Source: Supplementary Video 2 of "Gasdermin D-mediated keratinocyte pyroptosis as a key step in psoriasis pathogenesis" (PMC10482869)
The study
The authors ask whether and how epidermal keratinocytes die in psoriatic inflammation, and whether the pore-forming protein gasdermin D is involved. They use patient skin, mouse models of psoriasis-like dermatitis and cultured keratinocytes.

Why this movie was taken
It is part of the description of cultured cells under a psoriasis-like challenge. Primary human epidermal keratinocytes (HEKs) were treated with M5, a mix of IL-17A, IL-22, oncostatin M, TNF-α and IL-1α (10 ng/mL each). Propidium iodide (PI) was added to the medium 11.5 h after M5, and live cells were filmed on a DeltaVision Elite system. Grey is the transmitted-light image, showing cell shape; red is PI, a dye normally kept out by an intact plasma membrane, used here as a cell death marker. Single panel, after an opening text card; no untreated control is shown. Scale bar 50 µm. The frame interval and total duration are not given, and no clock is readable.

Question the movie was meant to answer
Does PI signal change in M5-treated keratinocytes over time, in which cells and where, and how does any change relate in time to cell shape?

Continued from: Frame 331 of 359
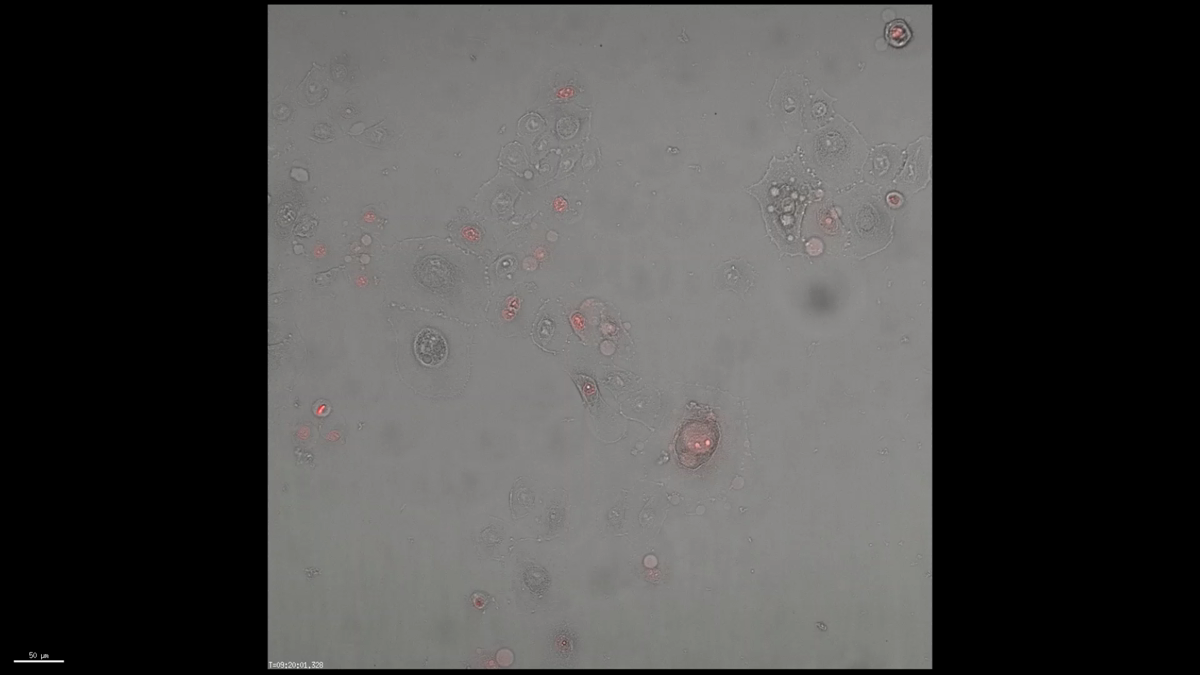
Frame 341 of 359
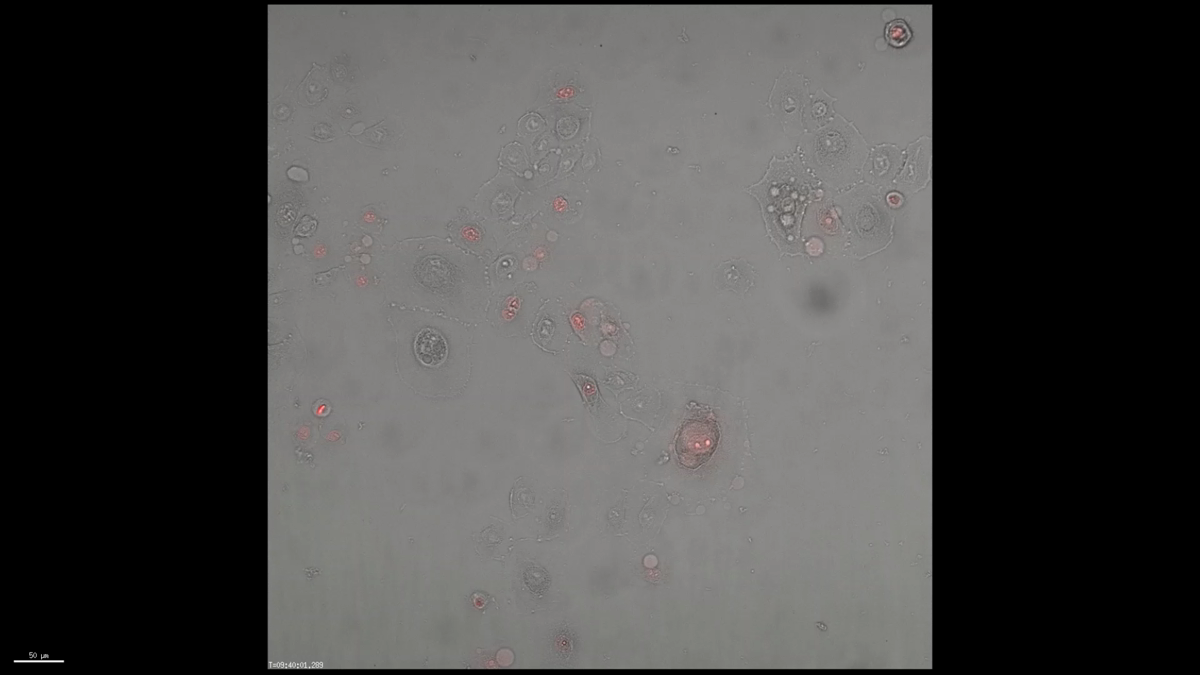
The keratinocytes mostly hold their states over these 20 minutes by the clock (now 9 h 40 min), with little new PI entry. The largest flat cell's PI has reached a plateau around its bright spots, probably because the accessible nucleic acid is close to saturated or the leak has equilibrated. Its main balloon is still recognisable as a broad, PI-tinted disc over the nucleus, although its border is fainter than before. The border has softened gradually, and the focal plane is also shifting, so this does not show that the envelope has failed or settled onto the cell body. PI is not lost from the spots, as expected if it is bound to retained nucleic acids.

The cell beside the oldest balloon keeps its PI and its blebs. The right-hand dark, flat cell barely changes: its vesicles persist and PI around its nucleus stays very weak, so it remains far behind its small neighbour, whose nucleus and balloons are now plainly tinted. The other two large central flat cells remain PI-negative, so their membranes hold.

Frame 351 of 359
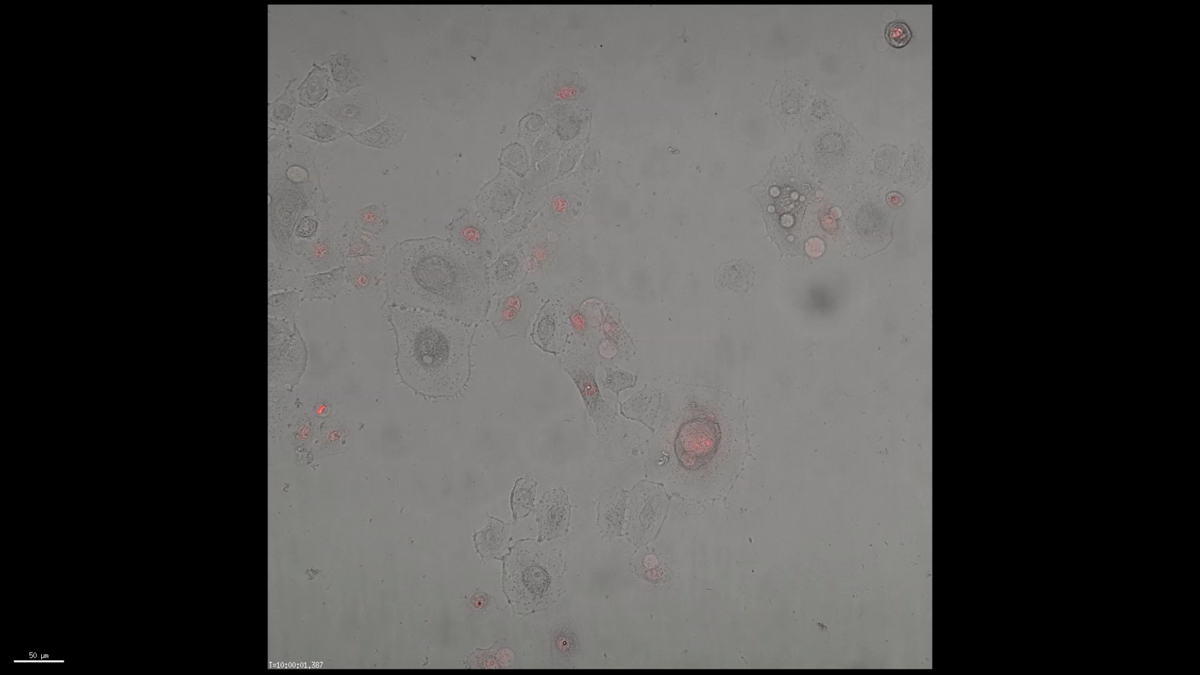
The keratinocytes mostly hold their states over these 20 minutes by the clock (now 10 h), with no convincing new PI entry. Focus has moved toward the cell bases throughout the field, so sharper margins and changed nuclear texture are not cell responses.

This lower plane shows what lytic failure spares. The spindle-shaped cell and several other PI-positive cells still have broad, attached bodies, and the largest flat keratinocyte keeps its wide, spiky margin around its PI-positive centre. Their adhesions probably outlast the membrane barrier, leaving permeable corpses in place rather than apoptotic fragments. In pyroptotic macrophages, too, organelles including the nucleus are retained in the corpse (PMC10611922). Many balloons fade in this plane, probably because they stand above the substrate, so this is not evidence of collapse.

The right-hand dark, flat cell keeps its vesicles with only a very weak perinuclear PI tint. The other two large central flat cells exclude PI and share an intact beaded border. The lower one carries a round vacuole by its nucleus, but it was there at the first time point, so it is not a sign of failure: this cell has stayed intact for the whole 10 h.

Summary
Keratinocytes exposed to psoriatic cytokines lost membrane integrity one by one, while many neighbours stayed intact. Filming began at least 11.5 h after M5, with about nine PI-positive cells already present; by 10 h of filming (frame 351) about 22 were clearly positive and a few more weakly tinted. A left-colony cell and the cell beside the compact corpse became positive at 60–80 min. The spindle-shaped cell ballooned and stained together at 2 h–2 h 20 min, and a dense rounded cell gained PI from 2 h 20 min. The right-hand group began leaking at about 3 h 40 min, and the largest flat cell at about 5 h 20 min; its PI was strong by 9–10 h. The cell beside the oldest balloon blebbed from about 6 h 20 min and became weakly PI-positive by 7 h 40 min.

Ions and water probably enter through a leaky membrane and lift it from the cortex as smooth balloons, while adhesions hold the corpse in place. Swelling can last for hours: the oldest balloon grew from about 10 to 23 µm between the start and 6 h 40 min. Cytokine-induced gasdermin D pores could do this, but the movie does not show the molecular route.

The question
The movie answers it partly. PI does increase: scattered small, spindle-shaped and large flat cells gain it, mainly in the nucleus, with a weaker tint in balloons (compare frames 61, 129, 206, 283 and 351). Smooth ballooning on attached cells accompanies most clear new entries; one cell was already rounded when it leaked. The order varies: blebs came first beside the compact corpse (frames 81–91) and beside the oldest balloon (245–283); both rose together in the spindle cell (110–148); faint PI came first in the right-hand small cell (168–206) and the largest flat cell (216–235). In macrophages, pyroptotic cells stay attached until they leak whereas necroptotic ones round up and detach first (PMC6294780), so attachment fits pyroptosis-like lysis. But with 20-minute sampling, weak PI near the detection limit, focus changes and no untreated or gasdermin D-deficient control, neither M5 nor gasdermin D can be assigned as cause.

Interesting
First, the right-hand dark, flat cell shows a very weak perinuclear PI tint from 6 h 20 min, then fills with vesicles from about 7 h 40 min, yet gains almost no more dye by 10 h. It may be vacuolating, repairing its membrane, or leaking ions faster than dye. That PI stays low is fairly certain, the meaning is not. A membrane dye, calcium imaging and ESCRT-III inhibition would separate these.

Second, the spindle cell's balloons lost much of their PI tint between 3 and 5 h, and its nucleus also dimmed by about a third while other long-positive nuclei did not. Its nucleic acids may degrade or escape before the envelope collapses. Confidence is moderate, because focus also affects tint. RNA and membrane dyes in z-stacks, with LDH release and NINJ1 knockdown, would test it.

Third, some late failures adjoin earlier ones, beside the oldest balloon, beside the compact corpse and in the right-hand group. Released danger signals or IL-1 could sensitise neighbours, but confidence is low because colonies are naturally clustered. Spatial statistics against randomised positions, single-cell laser killing, and medium flow or IL-1 receptor blockade would test it.

